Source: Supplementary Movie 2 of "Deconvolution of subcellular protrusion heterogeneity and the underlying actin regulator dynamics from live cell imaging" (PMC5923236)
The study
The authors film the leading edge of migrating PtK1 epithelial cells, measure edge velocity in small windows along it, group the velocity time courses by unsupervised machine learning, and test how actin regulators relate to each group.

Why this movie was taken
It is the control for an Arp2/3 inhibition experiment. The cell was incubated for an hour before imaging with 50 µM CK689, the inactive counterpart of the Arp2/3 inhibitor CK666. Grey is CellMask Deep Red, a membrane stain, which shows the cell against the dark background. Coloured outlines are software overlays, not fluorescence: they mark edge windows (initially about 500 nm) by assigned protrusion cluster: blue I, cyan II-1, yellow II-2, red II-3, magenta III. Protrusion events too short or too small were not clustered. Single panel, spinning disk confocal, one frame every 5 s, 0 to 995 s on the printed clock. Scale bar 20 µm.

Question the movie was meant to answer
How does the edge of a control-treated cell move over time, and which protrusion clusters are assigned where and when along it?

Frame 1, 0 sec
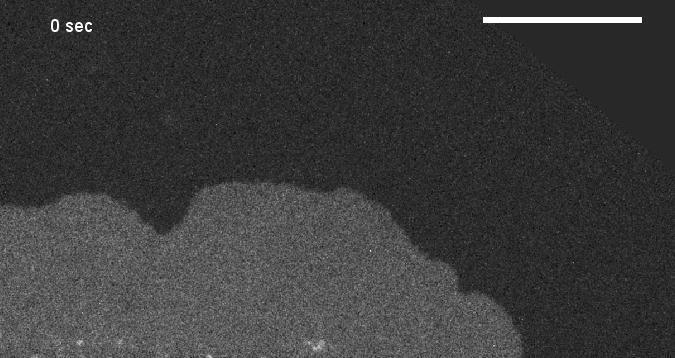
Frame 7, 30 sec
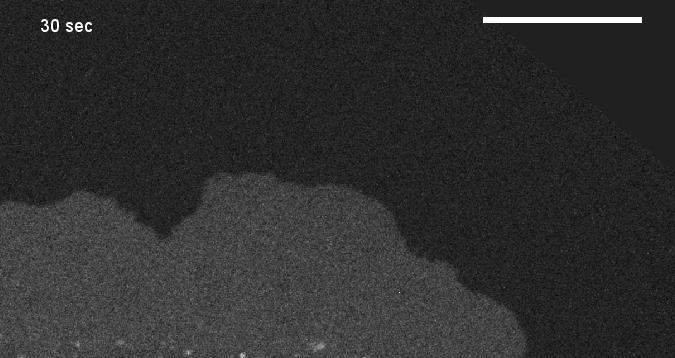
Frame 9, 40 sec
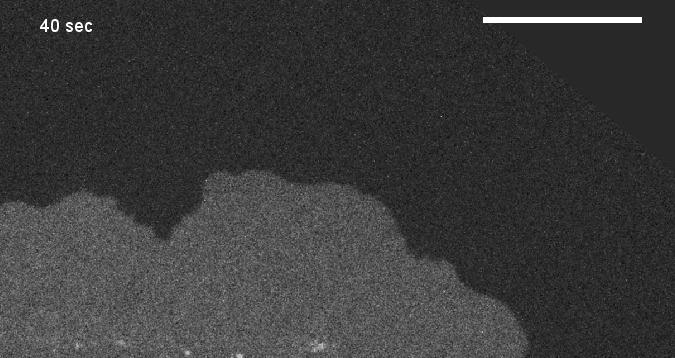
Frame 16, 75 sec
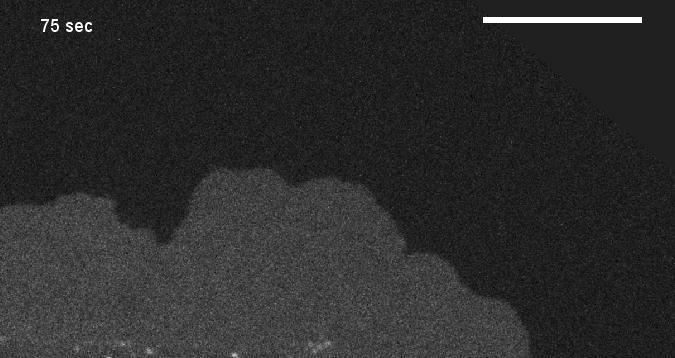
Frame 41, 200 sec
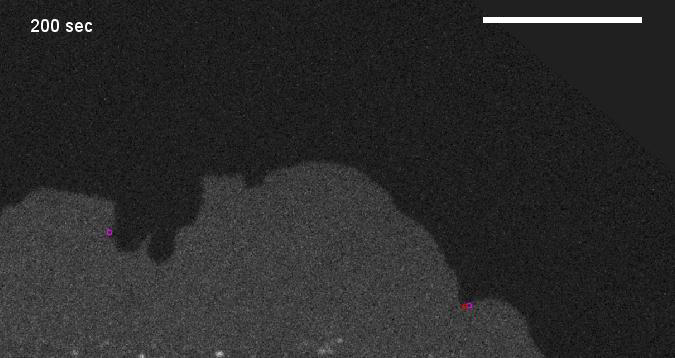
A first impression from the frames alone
Hollow bases sink at nearly constant speed for minutes while the edge around them fluctuates. Seen in frames: read by eye from the sheets (about ±0.5 µm), the cleft base sinks about 10 µm from 0 to 560 s (about 1.1 µm/min). The notch base sinks about 13 µm from 195 to 735 s (about 1.5 µm/min). The last flank hollow sinks about 7 µm from 750 to 995 s (about 1.8 µm/min). All three tracks look close to straight lines, although neighbouring lobes advance, stall and collapse. Established knowledge: edge velocity is membrane-proximal assembly minus rearward flow, modified by adhesion and tension. Inference: a hollow base may be a distinct, non-fluctuating state in which assembly is almost off and the edge is carried back at a steady flow or contraction speed, until it abruptly switches to protrusion. The study clusters protrusion only, so steady retraction of this kind would go unclassified.

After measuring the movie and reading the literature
Hollows in a cell's edge deepen steadily
In this one cell, the bottoms of all four tracked hollows in the edge moved back at a nearly constant 1 to 2 micrometres per minute for 3 to 9 minutes, while the lobes beside them surged, stalled and collapsed.

Actin flow, assembly and myosin were not imaged, so why the hollows retreat steadily cannot be tested here. What can be seen is the movement.

In this one cell, 4 of 4 tracked hollows retreat nearly steadily. The cleft base moves at 1.12 µm/min for 560 s, the notch at 1.51 for 540 s, the flank hollow at 1.77 for 295 s, and a fourth, unlisted hollow at 1.27 for 170 s. Straight lines leave 0.09-0.14 µm unexplained; five lobe tips tracked the same way leave 0.46-0.88 µm. A second segmentation agreed for the cleft and notch. The speeds are not exactly constant: one-minute values vary by about 15%, more than tracking noise. Drift would move hollows together, but the cleft and notch differ in speed at the same time and their residuals are uncorrelated.

Elsewhere the result is weaker. Only 2 of 6 hollows tracked in other movies, both in the DMSO cell, are comparably straight; the large bay in the CK666 cell is steady only after a slow start, and one dip slides sideways. Choosing edge that retreats for minutes could itself favour steadiness. Comparing all edge that retreats at 1-2.5 µm/min, concave edge is steadier than convex edge in 6 of 6 cells, clearly in 4. Three results limit this. Against flat edge, concave edge is steadier in only 4 of 6. At matched slower speed the untreated cell reverses. And where the edge is not retreating, concave edge is less steady than convex in 5 of 6. Concavity is therefore not a quiet state in general.

The likeliest reading, inferred, is that a hollow base receives little push from new actin and rides inward on the network behind it. Speed falls with edge angle roughly as expected for one-way carriage in the cleft, less well in the notch. A contractile arc between pinned shoulders remains the main rival. 'Assembly almost off' and 'distinct state' are not shown.

The paper clusters only protrusion. Its averaged curves are nonetheless flat before protrusion onset, near -1.2 µm/min in CK689 cells, so the average form is already plotted; Supplementary Fig. 6 adds only clustering checks and counts. PMC4766498 already proposed retraction through continuing lamellar flow after lamellipodial loss. What remains new is the site-by-site steadiness in one cell. My search covered mostly abstracts, so older work may hold it. Actin speckle imaging at a hollow base would decide.

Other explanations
(a) Tension: a contractile arc or line tension between pinned shoulders draws the bay in at a viscous speed (25%). For: smooth bays, fixed cleft walls, fitted notch radius grows from 1.6 to 5.4 µm. Against: simple line tension should slow as radius grows, yet notch speed is 1.47-1.49 in both halves. Not excluded. (b) Selection (15%): any edge chosen for minutes of retraction looks steady. Against, in this movie: at equal mean retraction concave residual is 0.44 times convex and 0.49 times flat. For: outside this movie the gap to flat edge is inconsistent (ratios 1.82, 0.88, 0.67, 0.80, 1.24), and concave edge that is not retracting is less steady than convex in 5 of 6 movies, so concavity alone is not quiet. (c) Assembly and flow both vary but cancel (about 4%): untestable here. (d) Drift or thresholding artefact (about 1%): uncorrelated residuals, two segmentations.

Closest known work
Nearest opened: PMC4766498 (passages): REF52 fibroblasts; loss of the lamellipodial network with continuous lamellar retrograde flow is said to correlate with robust edge retraction. Same proposed mechanism; differs in being PDGF-washout triggered, edge tracked at 2 min, no hollows or constancy test in passages read. PMC2535565 (passages): lamellipodium and lamellum flow zones, withdrawal and regrowth, uniform flow 1.6 µm/min in one condition; no hollow-base speed in passages read. PMC5923236 (source): flat mean retraction, ensemble only. PMC5705165 (abstract only): model in which contraction-driven centripetal flow retracts the boundary and protrusion counters it. PMC3086868 (abstract only): keratocytes, persistent versus variable retraction by adhesion, whole cell. Left as new: the 5 s measurement that individual hollow bases in one cell retreat steadily while adjacent lobes do not.

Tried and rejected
Material-point tracks seeded at bay bases slid onto walls or snapped at the start in most cases; discarded as base tracks. A directional extremum tracker replaced them and reproduced the main-movie rates. The Movie 1 flank dip moves sideways, so its track is not a base speed. Common cell-wide speed: rejected. Equal erosion in all directions: poor fit in the cleft. Generalisation that concave edge is always quieter: rejected by the non-retracting comparison. Pooled p = 0.0008 (28 concave, 53 convex patches) treats patches within a cell as independent, so I no longer rest on it.

